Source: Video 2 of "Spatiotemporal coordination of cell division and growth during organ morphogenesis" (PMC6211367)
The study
The authors use live confocal imaging and computer modelling to study how growth and cell division are coordinated in the developing first leaf of Arabidopsis thaliana, comparing cell layers and comparing wild type with the speechless (spch) mutant, which lacks stomatal lineages.

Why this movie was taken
It is an example cell from a time-lapse of a wild-type-background leaf (abaxial epidermis, seedling in a perfused imaging chamber), used when sorting epidermal cells by their SPCH signal. The line carries two GFP fusions, shown in one grey channel: PIN3-GFP marks epidermal cell membranes, and pSPCH:SPCH-GFP reports the transcription factor SPEECHLESS, seen in nuclei when present. Single panel of 2D images; the surroundings of the followed cell appear blacked out. Frames are about 1 h apart over 57 h; time points 18–24 h are missing because the stage moved, so expect a jump. No clock is printed. Scale bar 10 µm.

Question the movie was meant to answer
What does this cell do over the recording, and when and where, if at all, is SPCH-GFP signal visible?

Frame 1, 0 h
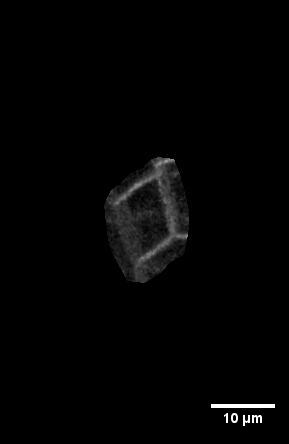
The system is a single abaxial epidermal cell in a young, growing Arabidopsis leaf. It is glued to its neighbours by shared walls, so it must expand with them and can add cells only by building new walls across itself. PIN3-GFP, an auxin exporter fusion in the plasma membrane, outlines it. SPCH-GFP would appear in the nucleus. From other work, SPCH is the bHLH factor that starts the stomatal lineage and drives asymmetric divisions. It typically persists in the smaller, meristemoid-like daughter and fades from the larger one, which can then become a pavement cell. Cells without sustained SPCH divide more symmetrically and eventually stop. Following this cell asks which path it takes, and whether SPCH appears before or after any division.

At the start the cell is small, undivided and four-sided, roughly 8 by 10 µm, with no wall crossing its interior. The interior is darker than the membranes and has no distinct nuclear spot, so SPCH-GFP is absent or below detection. PIN3-GFP is strongest along two opposite walls, weaker and broader on a third and hardly resolved on the fourth. This could reflect uneven PIN3 distribution, although walls tilted relative to the image would also look faint and blurred.

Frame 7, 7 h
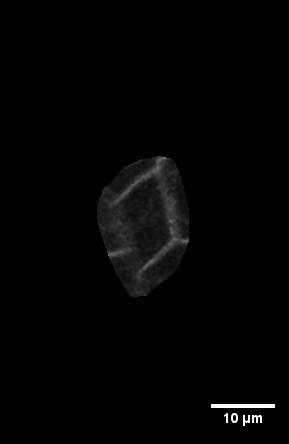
The followed cell grows without dividing, while the neighbour beyond its broad, faint side wall has probably just divided. Its resolved walls lengthen by roughly 10–15%, the longest from about 9.5 to 11 µm, and it keeps its four-sided shape. Turgor probably stretches walls that are being loosened and rebuilt, with the surrounding tissue expanding too.

In the neighbour, a PIN3-GFP line is absent through 2 h, faint at 4 h and sharp from 5 h, ending against the followed cell's flank. This fits a cell plate fusing with the parental wall, since dividing plant cells deliver membrane proteins, including PINs, to the plate. An existing wall coming into focus remains possible.

The fourth wall resolves as a broad band at 4–6 h, favouring wall tilt over missing PIN3. The dimming at 7 h affects all walls, so it does not indicate PIN3 loss. No nuclear SPCH-GFP is detectable, so this growth proceeds without visible SPCH.

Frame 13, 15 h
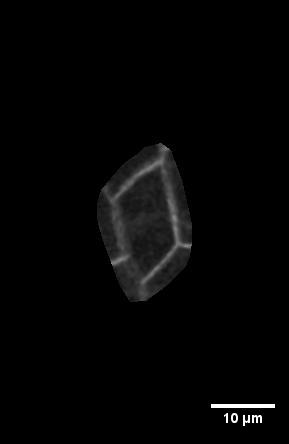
The followed cell keeps expanding without completing a division, and growth is now clearly strongest along its long axis. Its long outer side wall lengthens from about 11.5 to 13.5 µm and the opposed lower wall from roughly 7.7 to 8.3 µm, while the upper wall hardly changes. The cell's outlined area rises by about a third, from roughly 92 to 123 µm². Such anisotropy could come from oriented cellulose in the walls or from the direction in which the surrounding tissue grows. The gain is spread over the whole interval, at about 3% per hour in length and 1% in width if the images are hourly, so this is sustained wall extension rather than a burst.

PIN3-GFP now outlines nearly the whole cell. The side walls alternate between broad and sharp from hour to hour, so their sharpening by 15 h probably reflects wall tilt or focus rather than PIN3 redistribution. The cross-walls of adjoining cells stay joined to its flanks, as expected of cells held by shared walls.

A very faint, diffuse band lies across mid-cell at 13 and 15 h. It could be cytoplasm, weak nuclear signal or preparation for division, but it is too close to background to call SPCH-GFP or a new wall.

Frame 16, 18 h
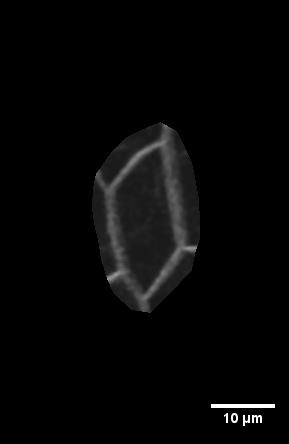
The cell has grown substantially without dividing. Its outer side wall lengthens from about 13 to 16.5 µm and its mid-cell width from roughly 9 to 10 µm, so growth remains mainly lengthwise. Almost all of this appears in the step after 17 h, where the known recording gap falls: the outlined area rises from about 131 to 182 µm², which at the earlier growth rate takes eight or nine hours. The frame labelled 18 h was therefore probably taken near 25 h, making this several hours of turgor-driven wall extension rather than a one-hour burst. Spread over an eight-hour gap, the long wall's growth is about 2 to 2.5% per hour, no faster than before.

The same four walls and neighbour junctions persist, with no wall across the interior. Thin, faint strands cross mid-cell at 16 and 17 h and are barely resolved at 18 h. A new wall would have strengthened over this time, so these, and perhaps the earlier band, are more likely cytoplasm between vacuoles. No nuclear SPCH-GFP is detectable on either side of the gap, though a brief pulse within it would have been missed.

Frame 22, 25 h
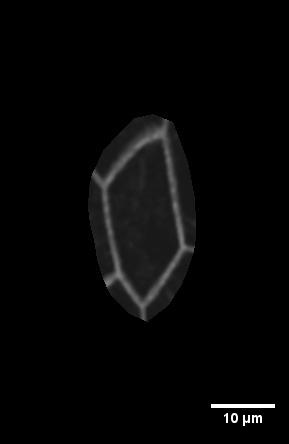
The cell keeps enlarging as one undivided compartment with no detectable nuclear SPCH-GFP, so it shows no sign of having entered the stomatal lineage. From upper corner to lower tip it lengthens from about 24.5 to 27 µm, or roughly 1.5% per hour, while mid-cell width rises from about 10.5 to 11.5 µm, around 1% per hour. Lengthwise growth is thus about half as fast as before the recording gap and less dominant over widening. The long side walls and the two walls meeting at the lower tip all gain close to 10%, so extension is fairly even around the cell rather than concentrated at one end.

Faint PIN3-GFP-line strands show more distinctly: a curved one at 19 h, then a lengthwise one in the upper half at 22–25 h. They change shape, stay dim and never span the cell, unlike a maturing cell plate. Cytoplasmic strands or membrane folds between vacuoles are more likely.

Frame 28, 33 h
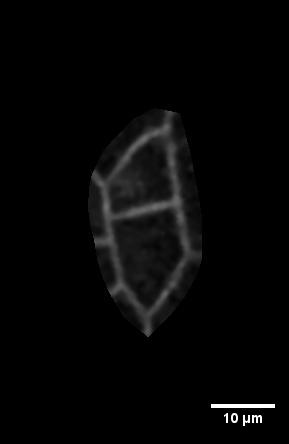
The cell divides between 29 and 30 h, and SPCH-GFP is first clearly visible just afterward, as a nuclear spot in both daughters. From 27 h, strands converge at mid-cell, and by 28–29 h they meet in an irregular patch with a darker centre, probably cytoplasm suspending the nucleus before division. Dim SPCH around a nucleolus is possible, but the patch is only about half as strong as the later nuclei. In a stomatal-lineage cell filmed in this study, by contrast, a filled, round SPCH nucleus is already visible in the hourly image before its first division. By 30 h a PIN3-GFP-bearing partition spans the cell crosswise, and it brightens relative to the older walls by 32–33 h as membrane probably accumulates. Mitosis itself falls between frames.

The division is mildly unequal: the upper daughter takes about 40% of the area. Its SPCH signal is still clear at 32 h and a weak, diffuse patch at 33 h, whereas the lower, larger daughter's is nearly gone by 32 h. That resembles the SPCH asymmetry known from stomatal lineages, although nuclear depth could contribute.

Lengthwise growth continues at a little over 1% per hour. A flanking neighbour also gains a cross-wall around 28 h, before the followed cell's own partition, its junction offset from the new wall by about 3.5 µm.

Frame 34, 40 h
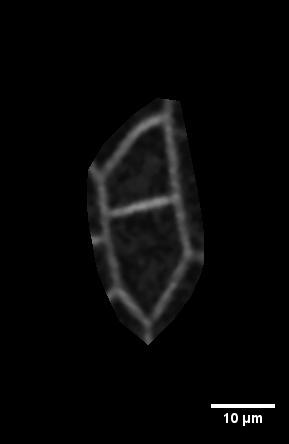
Both daughters expand without dividing, and the last clear SPCH-GFP signal fades from the smaller upper one. Its signal persists as a weak, diffuse patch at 34 h, is barely visible at 35 h and cannot be told from background by 38 h. The faint haze at 40 h is too diffuse to call a return. The lower daughter shows no nuclear signal throughout. SPCH was therefore visible for only four or five hours after division, probably through protein turnover, although a nucleus drifting out of focus could contribute. This weakens the case for the upper daughter becoming a SPCH-retaining meristemoid, but the signal could rise again before another division.

From upper corner to lower tip, the pair lengthens from about 29 to 32 µm, roughly 1.5% per hour. Both daughters gain a similar 10–12% in length, while the partition lengthens only about 3%, so growth stays mainly lengthwise and the mild size difference persists. The partition's PIN3-GFP rises further, from about 1.15 to nearly 1.4 times the level of the older walls. A change of focus should affect old and new walls alike, so this gradual rise probably reflects PIN3 accumulating in the young wall's membranes, though a difference in wall tilt remains possible.

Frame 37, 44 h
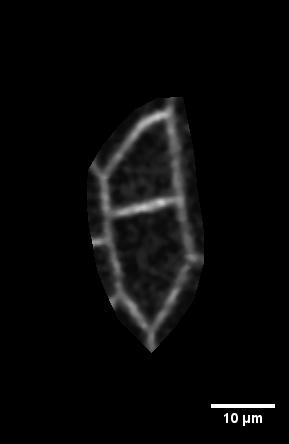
The two daughters keep growing without dividing again, and neither shows a distinct SPCH-GFP nuclear spot. From upper corner to lower tip the pair lengthens by about 5%, to roughly 34 µm, or around 1.5% per hour. Both daughters gain similarly, so the lower one keeps its size lead, while the partition between them does not measurably lengthen. Growth therefore stays mainly lengthwise.

Between 42 and 44 h the PIN3-GFP outlines sharpen and brighten together, and the partition keeps about 1.4 times the level of the older walls. The shared change is probably better focus or signal, whereas the partition's lead over older walls has barely changed since 40 h. A faint curved strand in the lower daughter at 44 h is probably cytoplasm between vacuoles. About eight hourly images after SPCH was last more than a trace, its absence further weakens the case for a persistent meristemoid, without excluding later re-expression.

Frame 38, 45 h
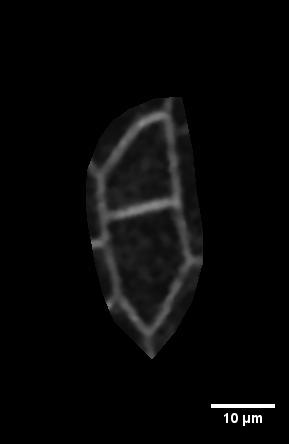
The two daughters hold their state over this hour: neither divides and neither shows a distinct SPCH-GFP nucleus. The pair measures about 34 µm from upper corner to lower tip at both times. Growth of 1 to 1.5% per hour would be too small to resolve in one step, so this does not show that wall extension has stopped.

PIN3-GFP dims along old and new walls together, and the partition loses its brightest patch yet keeps about the same lead over the older walls. A drop this fast and proportional suggests a change in focus or signal rather than PIN3 removal.

A faint PIN3-GFP line meets the upper daughter's long flank from the adjoining cell, just below the upper corner. It is not new: a line joined the same place from about 27 h and has come and gone since. It is therefore most likely a standing wall between neighbours that shifts in and out of focus, not a fresh division next door.

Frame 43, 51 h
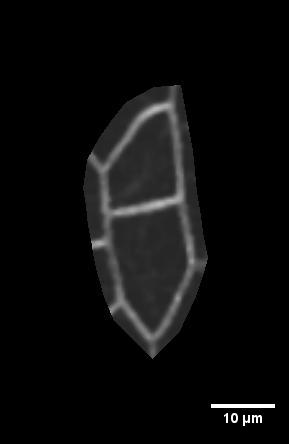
Both daughters keep expanding without dividing, and neither regains a distinct SPCH-GFP nucleus. From upper corner to lower tip the pair lengthens from about 34 to 36 µm, a little over 1% per hour. Each daughter lengthens by around 6%, while the partition gains no more than about 2%. Growth is thus clearly lengthwise, and the lower daughter stays larger.

Faint mottling in the upper daughter at 46–47 h and a short oblique streak at 51 h are probably cytoplasm around vacuoles; neither forms a nuclear spot or spans the cell. The interior haze at 51 h also fills the neighbours, so it is background rather than SPCH. About 14 hourly images after the last more-than-trace signal, sustained lineage activity looks still less likely.

The neighbour's line beside the upper daughter's flank dims by 50 h and is barely resolved at 51 h, repeating the appearing and disappearing seen since about 27 h. Loss of focus on a standing wall explains this better than a wall being removed.

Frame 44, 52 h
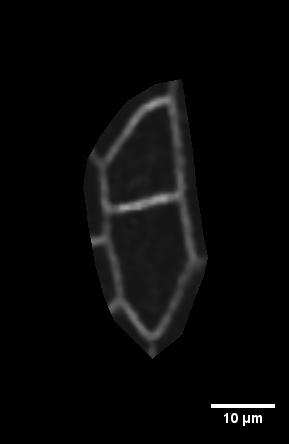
The two daughters remain undivided, with no distinct SPCH-GFP nucleus in either. From upper corner to lower tip the pair lengthens by roughly 2%, to about 37 µm. That is compatible with the continuing lengthwise growth of around 1% per hour, because blurred corners make a single step too uncertain to show acceleration.

The oblique streak in the upper daughter is replaced within the hour by a faint short arc just above the partition. A structure that shifts so quickly is probably cytoplasm displaced around the vacuole, rather than a forming wall. The arc is too weak and thin to call a SPCH-GFP nucleus. The interior haze falls in daughters and neighbours alike, supporting its reading as background.

PIN3-GFP also dims along the older walls, while the middle of the partition stays strong and its ends fade. The division wall may carry more PIN3, but this uneven change over one hour more likely reflects focus or wall tilt than transporter redistribution.

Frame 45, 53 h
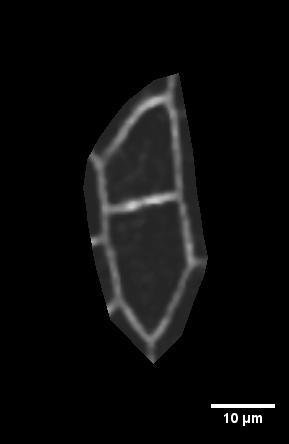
Neither daughter divides during this hour, and neither regains a distinct SPCH-GFP nucleus. The pair lengthens from upper corner to lower tip by about 2%, to roughly 38 µm, while the partition hardly changes. This fits continued lengthwise growth, though a single step is close to measurement error.

In the upper daughter, the short arc gives way to faint, branching strands that meet near mid-cell. Cytoplasm threading between vacuole lobes, perhaps around the nucleus, would explain both the shape and the rapid rearrangement. Similar strands converged before the 29–30 h division, but here they are dimmer and surround no clear patch, so they are weak evidence that another division is coming. None is a wall.

The interior haze rises again in daughters and neighbours alike, so it is not SPCH. PIN3-GFP brightens along old walls and the partition together, supporting focus or signal level over transporter redistribution as the cause of the dimming at 52 h.

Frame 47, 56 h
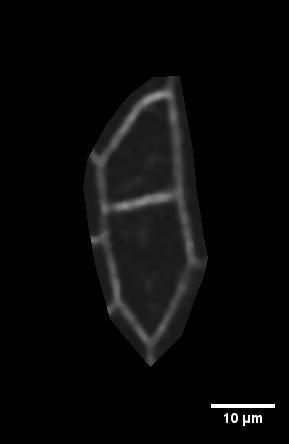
Both daughters keep growing without dividing, and neither shows a distinct SPCH-GFP nucleus. From upper corner to lower tip the pair lengthens from about 38 to 39 µm, again a little over 1% per hour. The partition gains little, so wall extension remains mainly lengthwise. The upper daughter still holds just over 40% of the area, so the mild inequality set at division has persisted through similar growth in both.

The strands meeting in the upper daughter at 53 h are largely gone by 55 h, replaced by faint short arcs, while weak streaks appear in the lower one and change shape by 56 h. Cytoplasm shifting around vacuoles fits this, and no division follows the earlier convergence. PIN3-GFP patches on the partition also move and dim along with older walls, favouring focus over redistribution.

About 18 hourly images after its last more-than-trace signal, SPCH looks transient here. The daughters have not necessarily stopped cycling, since their mother also grew undivided for over a day.

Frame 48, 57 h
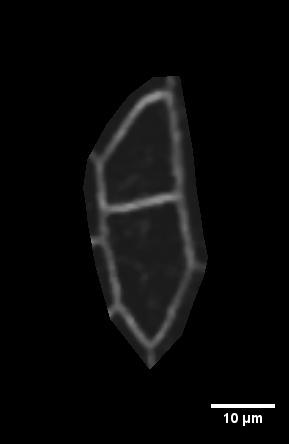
The recording ends with both daughters undivided and neither showing a distinct SPCH-GFP nucleus, about 22 hourly images after their division. From upper corner to lower tip the pair lengthens by about 1%, to a little over 39 µm. This matches the earlier rate, though one step is near measurement error. Faint streaks and a small patch below the partition in the lower daughter are too dim and irregular for a SPCH-GFP nucleus and are probably cytoplasm around vacuoles.

PIN3-GFP now runs more evenly along the partition to both side walls. Its patchiness and faded ends at 52–56 h therefore probably came from focus or wall tilt, and the wall appears fully joined.

Overall, the cell divides once, and SPCH is seen only briefly afterward, first in both daughters and longest in the smaller one. With similar later growth and no further division, this probably was not sustained stomatal-lineage activity. Pavement fate is plausible but unproven, because neither daughter has visibly differentiated.

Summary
The system is one abaxial epidermal cell, fixed to its neighbours by shared walls, that enlarges by wall extension (presumably turgor-driven) and adds cells by building walls inside itself. From 0 to 29 h it grew undivided, mainly lengthwise, with no clear nuclear SPCH-GFP. A large size step after 17 h matches the recording gap. With hourly images, the first frame falls near 3 h of the recording, the division near 34–35 h and the last frame at 57 h, so labels are only approximate times. Length grew about 3% per hour before the gap and about 1.5% after it. Strands converged at mid-cell from 27 h, probably cytoplasm around the nucleus. Between the frames labelled 29 and 30 h the cell divided crosswise and mildly unequally, leaving the upper daughter about 40% of the area. SPCH-GFP then marked both nuclei, nearly gone from the larger daughter by 32 h and reduced in the smaller to a weak patch by 33–34 h and a trace at 35 h. Both daughters then grew similarly, without further division, to the end, about 22 h after dividing. Overall, length from upper corner to lower tip rose from about 14 to 39 µm, while mid-cell width rose only about 1.4-fold.

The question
The cell expands, divides once at 29–30 h, and its daughters expand undivided until recording ends. SPCH-GFP is first clear at 30 h in both daughter nuclei, persists longer in the smaller upper one, and is undetectable by 38 h. The movie answers what the cell does clearly: frames at 0 and 18 h show the undivided cell, 29–30 h the division, and 44, 52 and 57 h the stable pair. It answers the SPCH part only partly. The interval 30–35 h shows the signal, but onset relative to mitosis is unresolved: the mid-cell patch at 28–29 h is weak and irregular, whereas the stomatal-lineage cell in the companion movie shows a round SPCH nucleus just before its first division and keeps SPCH in one daughter. A pulse in the gap would be missed, and nuclear depth could affect brightness. Final fate is not shown.

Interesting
First, the larger daughter reaches roughly 220 µm² at 57 h, close to her undivided mother just before division (about 224 µm²), yet does not divide. Size alone may not trigger division, or she may have lost division competence; in cotyledons, larger stomatal-lineage ground cells divide less often and lose SPCH faster [PMC11914061]. I am fairly sure of the sizes, unsure of the cause. Longer tracking with a cell-cycle reporter across many cells would test this.

Second, the flanking neighbour's new cross-wall, seen from about 28 h and so before the followed cell's own partition, meets it about 3.6 µm from that partition when the latter appears, widening to nearly 5 µm as the cells grow. Plant cells often avoid four-way junctions, so the neighbour's wall may have influenced the later division site. The offset and order are clear, but the spacing could be chance. Preprophase-band imaging and comparison with randomly placed walls would help.

Third, the partition's PIN3-GFP rises from about 0.9 times the older walls' level at 30 h to nearly 1.4 times by 40 h, and mostly stays there through 57 h. Young membrane may gather or retain more PIN3; a difference in wall tilt could also contribute, so the cause is unsure. Three-dimensional imaging with a neutral membrane marker, plus photobleaching recovery, could separate these.

